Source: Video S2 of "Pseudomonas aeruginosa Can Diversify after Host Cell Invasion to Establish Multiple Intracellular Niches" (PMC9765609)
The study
The authors infect cultured human epithelial cells with P. aeruginosa carrying fluorescent gene-expression reporters, and follow where the intracellular bacteria are, which genes they express and how they respond to antibiotics.

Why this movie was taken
It follows bacteria reporting cdrA, a gene for a biofilm matrix protein, under a range of ofloxacin doses. Human corneal epithelial cells (hTCEpi) were infected with wild-type PAO1F carrying cdrA-GFP (MOI 10). At 3 h, amikacin (200 µg/mL, does not enter host cells) was added to all to kill extracellular bacteria, alone or with ofloxacin, which enters host cells. Six panels: top, no ofloxacin (No Ofl), 0.25, 0.5 µg/mL; bottom, 1, 2, 4 µg/mL (1 to 16× MIC). Green: bacteria expressing cdrA-GFP. Blue: Hoechst, nuclei. Red: propidium iodide, dead host cells. Grey: transmitted light (DIC). Widefield, one image per hour, 4 to 24 h postinfection; each time point appears to be repeated over several frames. No printed clock. Scale bars 20 µm.

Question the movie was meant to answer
Does ofloxacin, at each dose, affect the presence of cdrA-reporting bacteria in the cells over time, and what happens to the host cells?

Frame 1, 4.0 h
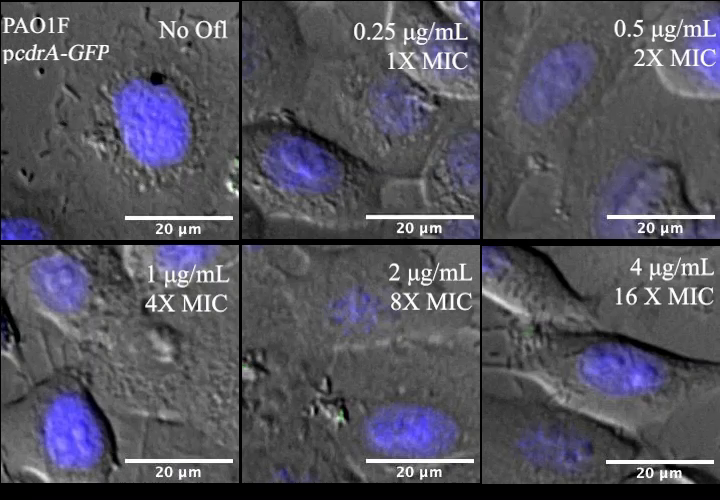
Corneal epithelial cells here are hosts to *P. aeruginosa* that entered before amikacin was added at 3 h. Amikacin kills bacteria left outside but does not enter host cells, so internalised bacteria are sheltered from it. Ofloxacin does enter and poisons DNA gyrase and topoisomerase IV, so the dose series tests whether that shelter still holds.

In other work, intracellular *P. aeruginosa* splits into bacteria that use type III secretion and spread through the cytosol, and bacteria that stay in vacuoles. The cdrA promoter rises with cyclic-di-GMP, the signal favouring a sessile, matrix-making state, so cdrA-GFP marks bacteria in a biofilm-like programme, which could tolerate a drug that works best on growing cells.

One hour into treatment, the host cells are alive at every dose: their Hoechst-stained nuclei are whole and none takes up propidium iodide, so membranes are still sealed. Few bacteria report cdrA: small specks at the edge of the untreated field, in a clump at 2 µg/mL and near a cell border at 4 µg/mL. Dark rods without GFP in the untreated field are probably bacteria not expressing cdrA or killed outside; DIC cannot settle which side of the membrane they are on. No dose effect can be judged yet.

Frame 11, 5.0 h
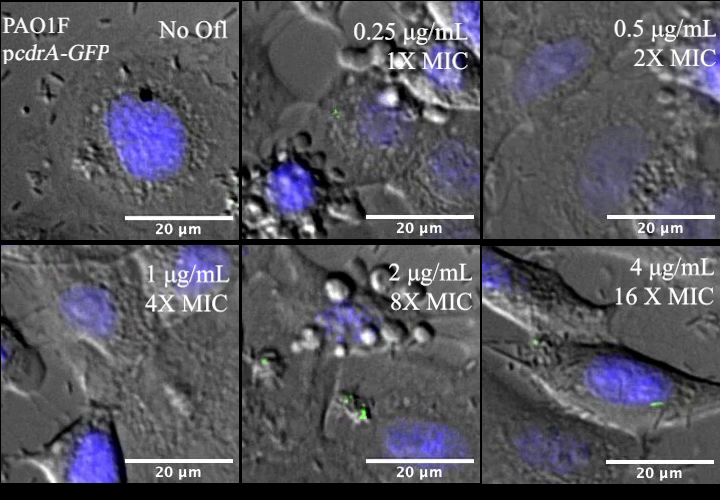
Some host cells have begun to bleb while keeping their membranes sealed. At 0.25 µg/mL one cell has collapsed into a cluster of blebs around a shrunken, brighter nucleus. At 2 µg/mL large blebs have formed around the upper nucleus, yet neither nucleus takes up propidium iodide. Blebbing means the membrane has come away from its actin cortex. In other work, ExoS injected by type III secretion induces blebs in epithelial cells (PMC8853526), so bacteria not reporting cdrA could be responsible. A companion recording of a mutant without type III secretion also shows a mass of bleb-like vesicles at 5 h, so a general response to infection or stress is possible too, and early apoptosis could explain the condensed nucleus. With so few cells, this does not follow dose.

cdrA reporting has risen slightly despite ofloxacin: the clump at 2 µg/mL is brighter, a speck has appeared at 0.25 µg/mL, and a single rod shows beside the nucleus at 4 µg/mL, probably inside that cell. The brightening suggests that some bacteria are still making GFP, although refocusing could contribute, and stable GFP can outlast the bacterium's viability.

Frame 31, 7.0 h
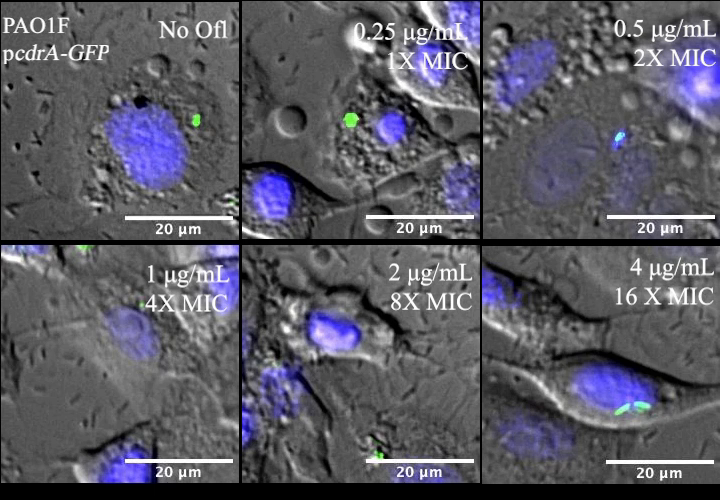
Bacteria in the cdrA programme are now present at every dose, so ofloxacin up to 16× MIC has not stopped reporting four hours into treatment. At 0.25 µg/mL the speck has become a compact cluster about 3 µm across, as has, on a smaller scale, the new spot beside the untreated nucleus. Growth within a vacuole probably explains this, though accumulating GFP could contribute. At 4 µg/mL one rod beside the nucleus became two by 6 h, and both then brightened. Division or a second rod entering focus would fit; continued GFP synthesis is likely, but viability is unproven. At 0.5 µg/mL a new spot coincides with Hoechst, probably stained bacterial DNA.

Host cells still exclude propidium iodide. Blebs have largely resolved at 2 µg/mL, and where the blebbed cell lay at 0.25 µg/mL there is now a spread one, so my earlier "collapsed" was probably reversible blebbing, unless another cell moved in. Beside the 0.25 µg/mL cluster, however, a nucleus has shrunk and condensed, suggesting stress or early death.

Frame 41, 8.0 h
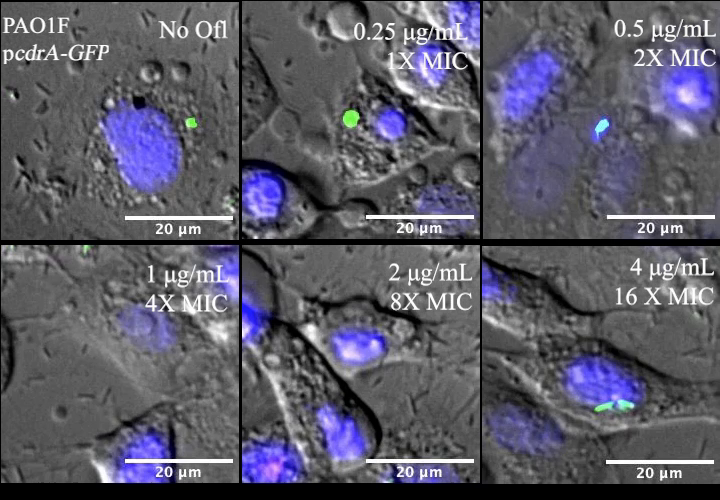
Bacteria in the cdrA programme persist in most fields, but the doses do not change in step. At 0.5 µg/mL the Hoechst-overlapping spot is larger and brighter in GFP, so these bacteria are probably still expressing cdrA, though refocusing could add to this. The 0.25 µg/mL cluster gains about a third in area within the hour while staying compact and rounded, as a growing group confined to a vacuole might; brighter GFP alone would also widen it. At 4 µg/mL the two rods still hug the nucleus, with little added length and no further division; gyrase inhibition or slow growth would both fit. The speck at 1 µg/mL and clump at 2 µg/mL are no longer visible. Lysis, lost focus or displacement are all possible, so this is not evidence of killing.

The host cells remain motile. At 2 µg/mL an elongated cell now extends across ground near the lost clump, which it may have moved or covered. A faint pink tint in a nucleus at that field's lower edge may be early propidium iodide entry. At 0.25 µg/mL the cell with the condensed nucleus still excludes the dye and stays spread, which favours stress over death so far.

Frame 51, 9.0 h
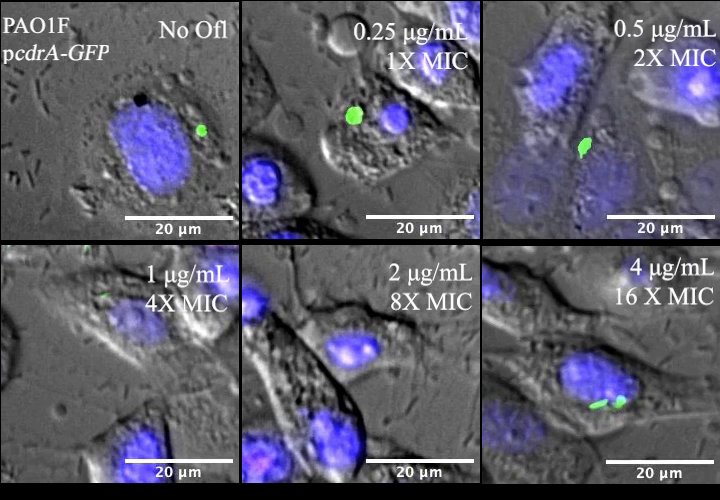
Bacteria in the cdrA programme are being carried along by live host cells, which supports their being inside. The untreated spot and the 0.25 µg/mL cluster each shift with the nearest nucleus, keeping spacing within about half a micrometre. The cluster gains only a little area this hour, so growth is slow or uneven.

At 0.5 µg/mL the group stays bright in cdrA-GFP but has lost its Hoechst overlap while nearby nuclei remain stained. That weakens my reading of stained bacterial DNA: focus may have changed, host DNA may have overlapped it, or live bacteria may have exported the dye. At 1 µg/mL a faint, thin rod appears beside a nucleus. It may not be the earlier speck, but reporting bacteria are still present at 4× MIC.

At 4 µg/mL the two rods remain beside the nucleus but look shorter, one nearly round. Tilting could explain this, as could damage; there is no sign of growth.

The faint pink at 2 µg/mL has not deepened, so progressive host death is not evident.

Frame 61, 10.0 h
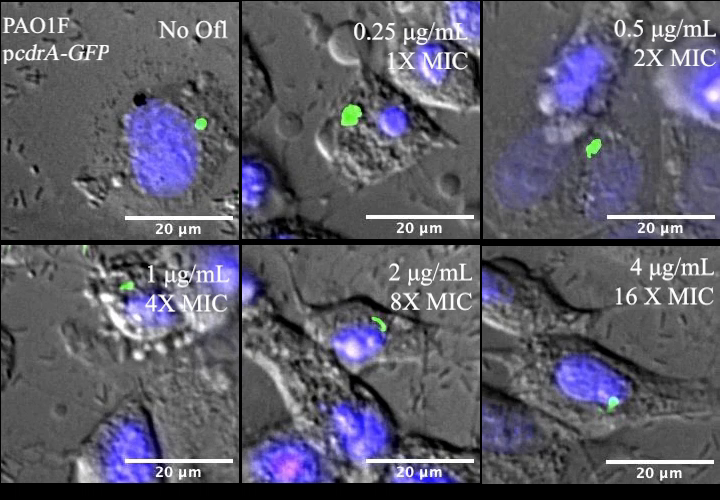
Bacteria in the cdrA programme are still gaining signal at some ofloxacin doses, while some host cells come under new stress. At 0.25 µg/mL the cluster has enlarged and its smooth outline has turned lobed, so slow growth now looks more likely; a loosening vacuole or changed focus could also contribute. At 1 µg/mL the faint rod is brighter and thicker, but its probable host has rounded up, leaving a fringe of small blebs. The upper cell at 0.5 µg/mL also retracts and blebs. Both exclude propidium iodide, so cortical contraction has preceded any membrane rupture.

At 2 µg/mL a curved bacterium, about 3 µm long, appears beside a nucleus. Delayed reporter expression, movement or refocusing could explain it; SOS-driven elongation is possible but unproven. The pink in the lower nucleus is now stronger, making early dye entry more plausible than I judged at 9 h.

At 4 µg/mL only one bright spot remains of the two rods: one may have lysed, moved against the other or left focus.

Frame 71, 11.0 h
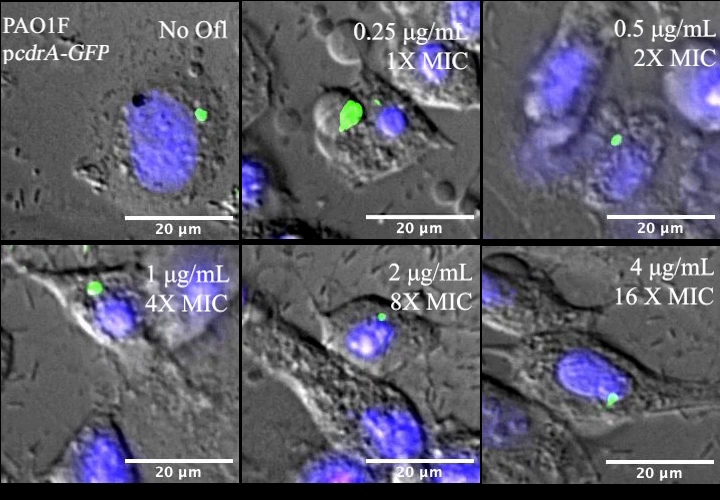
Bacteria in the cdrA programme persist at every dose but are changing shape. At 2 µg/mL the curved, 3 µm bacterium is now a round spot of about 1 µm beside the same nucleus, and the group at 0.5 µg/mL has also become smaller and compact. Tilting end-on or curling inside a vacuole would explain shrinking outlines. At 1 µg/mL, by contrast, the rod has rounded up while its reporter area has grown by more than half, which tilting does not explain; bacteria packing a vacuole, swelling or stronger GFP would. Wall damage is also possible: *P. aeruginosa* exposed to levofloxacin, a close relative of ofloxacin, can form round spheroplasts that depend on the SOS regulator RecA, as well as filaments (PMC10896071). Rounding therefore neither supports nor excludes the SOS response I raised at 10 h. The spot at 4 µg/mL is unchanged.

At 0.25 µg/mL the cluster has enlarged again, by about half, and a new speck lies near the condensed nucleus, perhaps a bacterium that spread from the cluster or newly began reporting. A large bleb now swells beside the cluster, but propidium iodide stays out.

The host at 1 µg/mL has respread with a long process, and the upper cell at 0.5 µg/mL has lost most of its blebs, so their contraction was reversible rather than a step to rupture.

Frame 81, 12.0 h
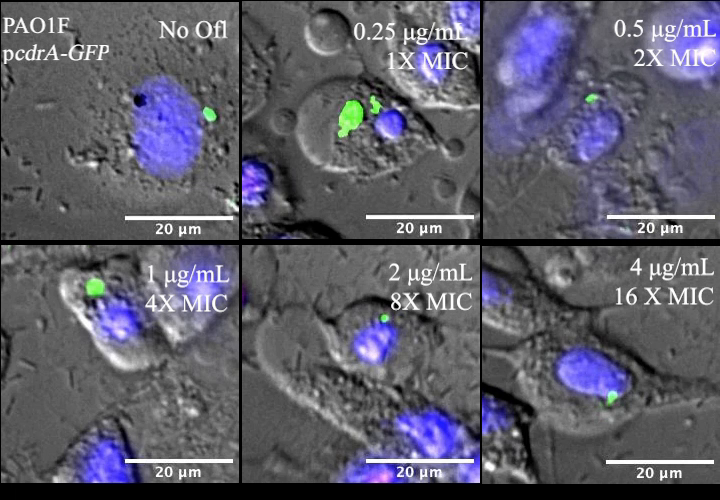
Bacteria in the cdrA programme are now expanding at two sites in the 0.25 µg/mL cell: the main cluster has gained about a quarter in area and trails a small tail, while the speck near the condensed nucleus has become an irregular group about 3 µm long. Growth, with bacteria released from the cluster, probably explains this, though newly induced reporting would look similar. The adjoining bleb has become one broad, smooth bulge, as when membrane detaches from the cortex, yet propidium iodide stays out of this cell. A neighbouring nucleus without reporters shows its first faint tint.

At 0.5 µg/mL the bacterium moves with its nucleus and looks elongated again, so tilting now explains its earlier rounding better than wall damage. At 1 µg/mL the signal is rounder and larger, about 3 µm, favouring a packed vacuole or swollen bacterium over an end-on rod. Its host has withdrawn its long process and rounded up around a smooth bulge of its own, still sealed. At 2 µg/mL the elongated cell without reporters also puts out a clear, smooth lobe, so detached membrane is not confined to cells carrying reporters.

At 2 and 4 µg/mL the reporter spots barely change: GFP persists, without visible growth.

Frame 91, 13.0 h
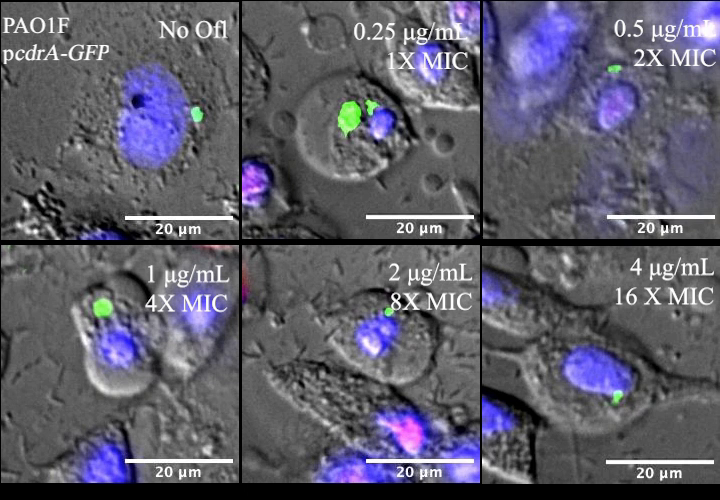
Propidium iodide is now entering some host cells, so membrane damage is advancing unevenly. At 2 µg/mL the elongated cell has withdrawn its smooth front lobe and its nucleus has turned strongly pink. A neighbouring nucleus at 0.25 µg/mL is pinker too. Neither cell shows cdrA-reporting bacteria. Non-reporting bacteria could be responsible, but dye entry does not point to type III secretion: in this cell type ExoS delays lysis (PMC8853526), and vacuolar bacteria lacking the whole secretion system still kill (PMC10597407). Other stress is possible too. At 0.5 µg/mL the cell carrying the reporting bacterium shows a weaker tint. Nearby nuclei stay untinted, which argues against a general rise in background.

Other hosts of reporting bacteria still exclude the dye, including the 0.25 µg/mL cell with the largest load and a bulge that now surrounds much of it. Its bacterial groups change outline without net growth. At 1 µg/mL the 3 µm bacterial focus is unchanged, while its host's bulge enlarges and a second bleb rises. The 2 µg/mL reporter host has also swollen into a broad, smooth dome. The reporting spots at 2 and 4 µg/mL persist without clear expansion. So cdrA reporting does not track with host death here, although these are very few cells.

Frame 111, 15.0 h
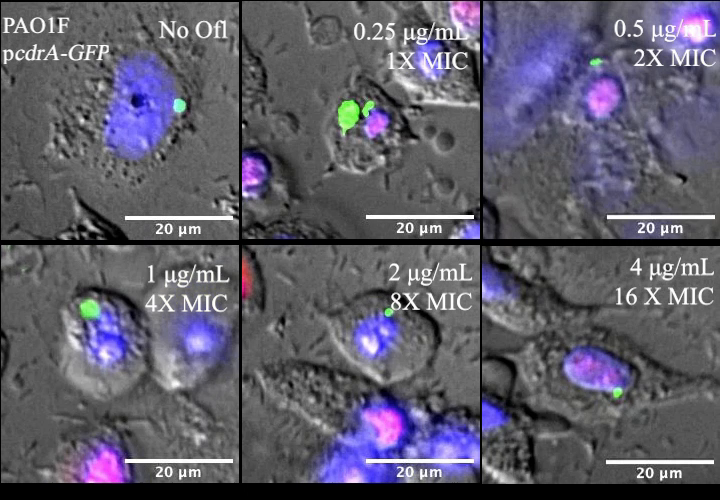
Host membranes are now failing in cells that carry cdrA-reporting bacteria. At 0.25 µg/mL, within the hour to 14 h, the smooth bulge disappears, the cell shrinks to its granular body and propidium iodide enters its nucleus, so the detached membrane probably ruptured or leaked. The bacterial groups stay together, as matrix or a surviving vacuole might allow. That breach could also let amikacin in, so persisting GFP no longer shows that these bacteria are sheltered or alive.

Dye entry deepens at 0.5 µg/mL. At 4 µg/mL it begins abruptly between 14 and 15 h, as the nucleus shrinks by about a sixth and the cell's smooth lower margin narrows; the nuclear signal reaches roughly half that at 0.25 µg/mL, so this membrane has leaked although the cell stays spread. A cell without visible reporters at 1 µg/mL also turns strongly positive. The independence from host death I suggested at 13 h is therefore weaker, but cause remains unresolved.

The 1 µg/mL reporter host still excludes dye, yet its Hoechst signal has become patchy, suggesting nuclear fragmentation or stained bacteria. Reporter hosts without ofloxacin and at 2 µg/mL remain sealed, so death does not simply follow dose.

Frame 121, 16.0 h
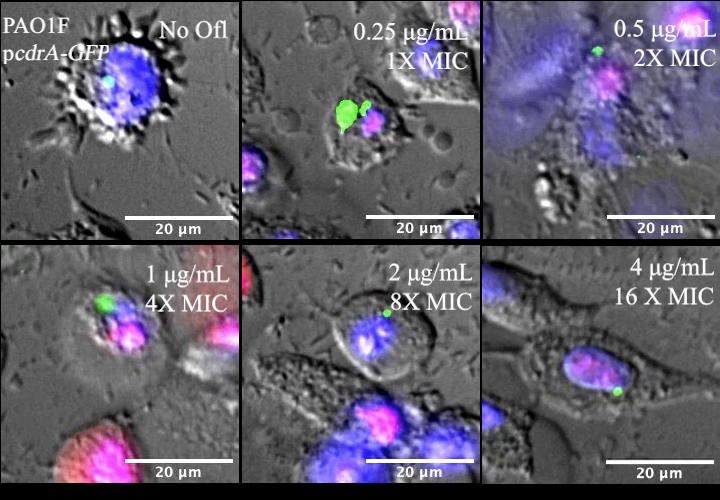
The cell without ofloxacin has abruptly contracted: within one hour its spread body rounds up under a dense crown of blebs, leaving thin fibres on the ground it covered. Its nucleus shrinks and brightens but excludes propidium iodide, so cortical collapse again precedes any rupture. The cdrA-reporting spot now overlies the nucleus and is smaller and dimmer, perhaps carried there by the contraction or partly out of focus. Cytotoxic bacteria not reporting cdrA could be responsible, and host injury clearly does not require ofloxacin.

At 1 µg/mL the membrane of the reporter host has now failed. Its smooth bulge fades and propidium iodide floods one part of the Hoechst-stained region, probably the nucleus. The patch beside the reporter takes up little dye, which would fit bacteria with intact membranes, or incomplete entry. Its neighbour also turns strongly positive. GFP persists, slightly softer.

Bacterial reporting at 0.25, 2 and 4 µg/mL barely changes, and the 2 µg/mL host stays sealed.

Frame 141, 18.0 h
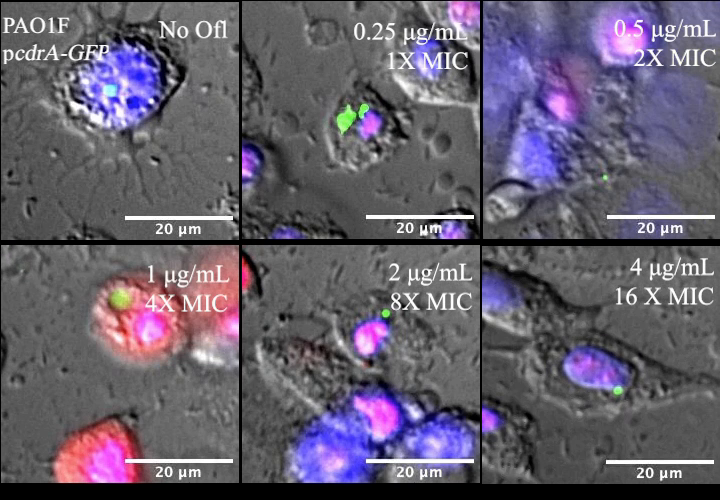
The host at 2 µg/mL loses its membrane barrier between 17 and 18 h: its smooth bulge collapses and the shrunken nucleus fills with propidium iodide, the same sequence as at 0.25 µg/mL. Its cdrA-reporting spot persists, although amikacin may now reach it.

At 0.25 µg/mL the main bacterial group shrinks by about 40% and becomes ragged, its first sustained decline, hours after its host leaked. At 0.5 µg/mL the former reporter is gone by 17 h, four hours after dye first entered its host, whose nucleus condenses. Loss after host leakage fits amikacin entering: in HeLa cells, ofloxacin-treated bacteria keep their GFP for hours, whereas amikacin and gentamicin soon cause lysis and GFP loss (PMC5930308). Dispersal, expulsion or a focus change remain possible. A separate tiny speck grows brighter nearby.

At 1 µg/mL propidium iodide spreads through the host cytoplasm, probably binding RNA, and the GFP dulls within two hours of the breach. The separate Hoechst patch is no longer distinct, weakening my suggestion of intact bacteria there.

The untreated cell reabsorbs most blebs and stays sealed, so its cortical collapse was partly reversible. The 4 µg/mL host and spot barely change, but a rounded neighbour there without reporters takes up dye at 17 h.

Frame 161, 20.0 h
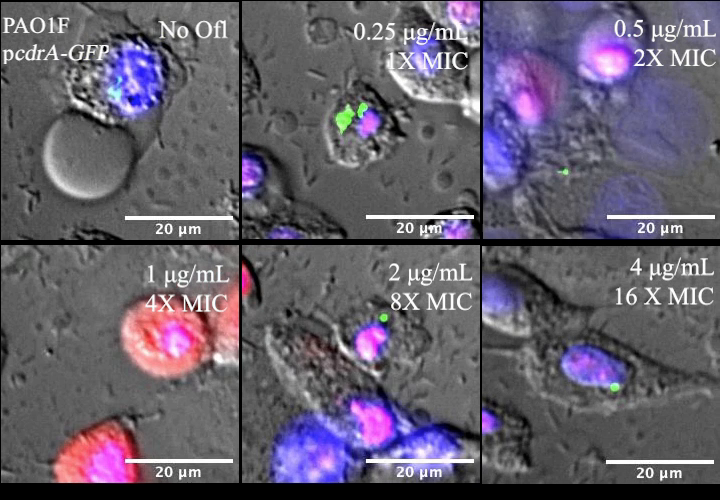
The untreated host is now losing its membrane-cortex attachment on a large scale. A small smooth bleb emerges at 19 h and swells within an hour to about 16 µm, nearly as wide as the cell body. Fluid driven into it by cortical contraction or osmotic swelling probably inflates it; its clear, organelle-free interior fits either. Propidium iodide stays out, but similar bulges preceded leakage at 0.25, 1 and 2 µg/mL. The cdrA reporter, compact until 19 h, breaks into dim specks beside the nucleus, suggesting that bacteria dispersed from a vacuole, though lysis or defocus could look alike.

At 1 µg/mL the 3 µm reporting focus vanishes between 18 and 19 h while its dead host remains, within about three hours of the membrane breach. After the earlier dulling, bacterial lysis with GFP release is plausible, more readily from amikacin than from ofloxacin, which leaves GFP in place for hours in other work (PMC5930308); expulsion is possible too.

The 0.5 µg/mL speck now resembles a short rod. Reporters at 0.25, 2 and 4 µg/mL barely change. The 4 µg/mL host, already leaky since 15 h, shows no deepening of its nuclear dye and stays spread, so a breached membrane need not end in visible collapse.

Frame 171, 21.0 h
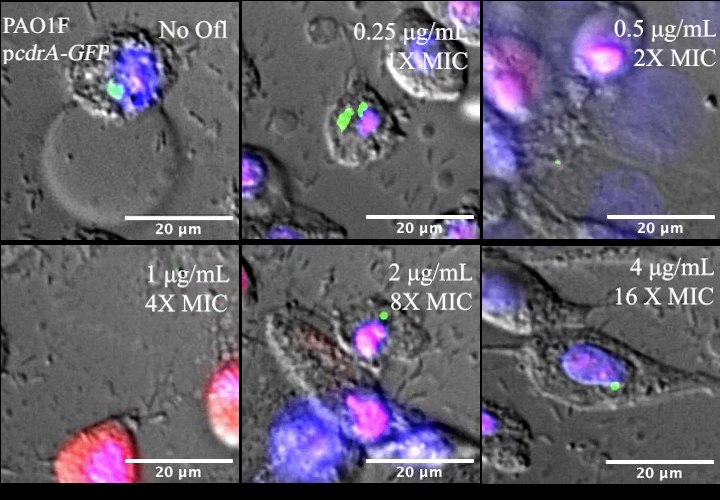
The untreated host's bleb keeps inflating, from about 16 to 25 µm across, and now dwarfs the rounded cell body. Its optical contrast fades as it grows, so water entry diluting the contents now looks likelier than cortical squeezing alone. Membrane may be drawn from the body, which retracts its thin margins. Faint pink flecks over the nucleus could be the first propidium iodide entry, but there is no flooding, so rupture is not yet shown.

Its cdrA reporter is again one bright, compact group about 3 µm across. That argues against the dispersal or lysis I proposed at 20 h; defocus explains the specks better, though regrouping or renewed expression is possible.

At 1 µg/mL the dead hosts have lost their hold: one positive cell now lies lower at the field's edge and the other has left.

The 0.25 µg/mL main group shrinks further and the 0.5 µg/mL rod dims to a speck, while reporters at 2 and 4 µg/mL persist without growth, the 4 µg/mL host still spread.

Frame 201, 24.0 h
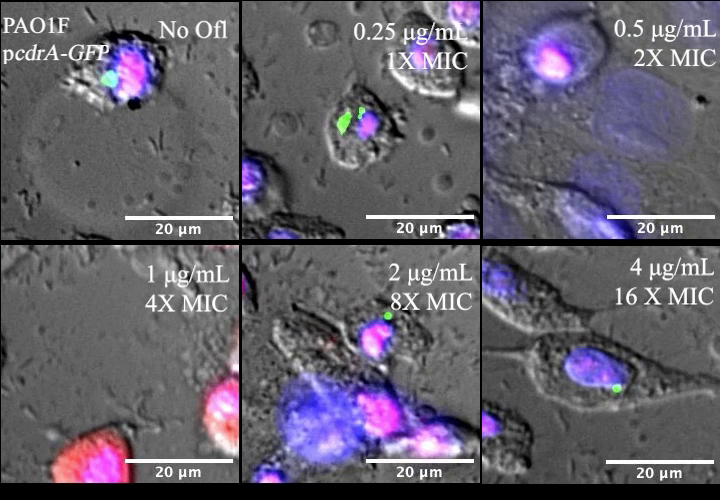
The untreated host now loses its membrane barrier: propidium iodide enters its nucleus by 22 h and deepens to 23 h, so the faint flecks at 21 h were probably early entry. Its bleb widens to about 32 µm and fades to a barely visible outline without collapsing, as if a leaky membrane let its contents equilibrate with the medium. The cdrA reporter stays compact beside the nucleus and reaches its largest extent, about 3.5 µm at 23 h, with fine specks around it at 22 and 23 h; further growth, brighter GFP or refocusing could each explain this.

At 0.5 µg/mL the reporting speck persists to 23 h, then is gone; lysis, expulsion or defocus could explain this, while large nearby nuclei exclude the dye. The 0.25 µg/mL groups become slightly more ragged, and a neighbouring nucleus turns dye-positive at 24 h. At 2 µg/mL another cell becomes dye-positive, yet the reporter persists. At 4 µg/mL a rounded neighbour respreads, and the reporter host remains spread although its nucleus has held dye since 15 h.

Reporters thus remain at 24 h without ofloxacin and at 0.25, 2 and 4 µg/mL, but not visibly at 0.5 or 1. Neither their loss nor host death follows dose in these single fields. Tolerance of the biofilm-like state could explain persistence at 16× MIC, but ofloxacin-treated bacteria can stay fluorescent for hours (PMC5930308), so GFP does not prove viability.

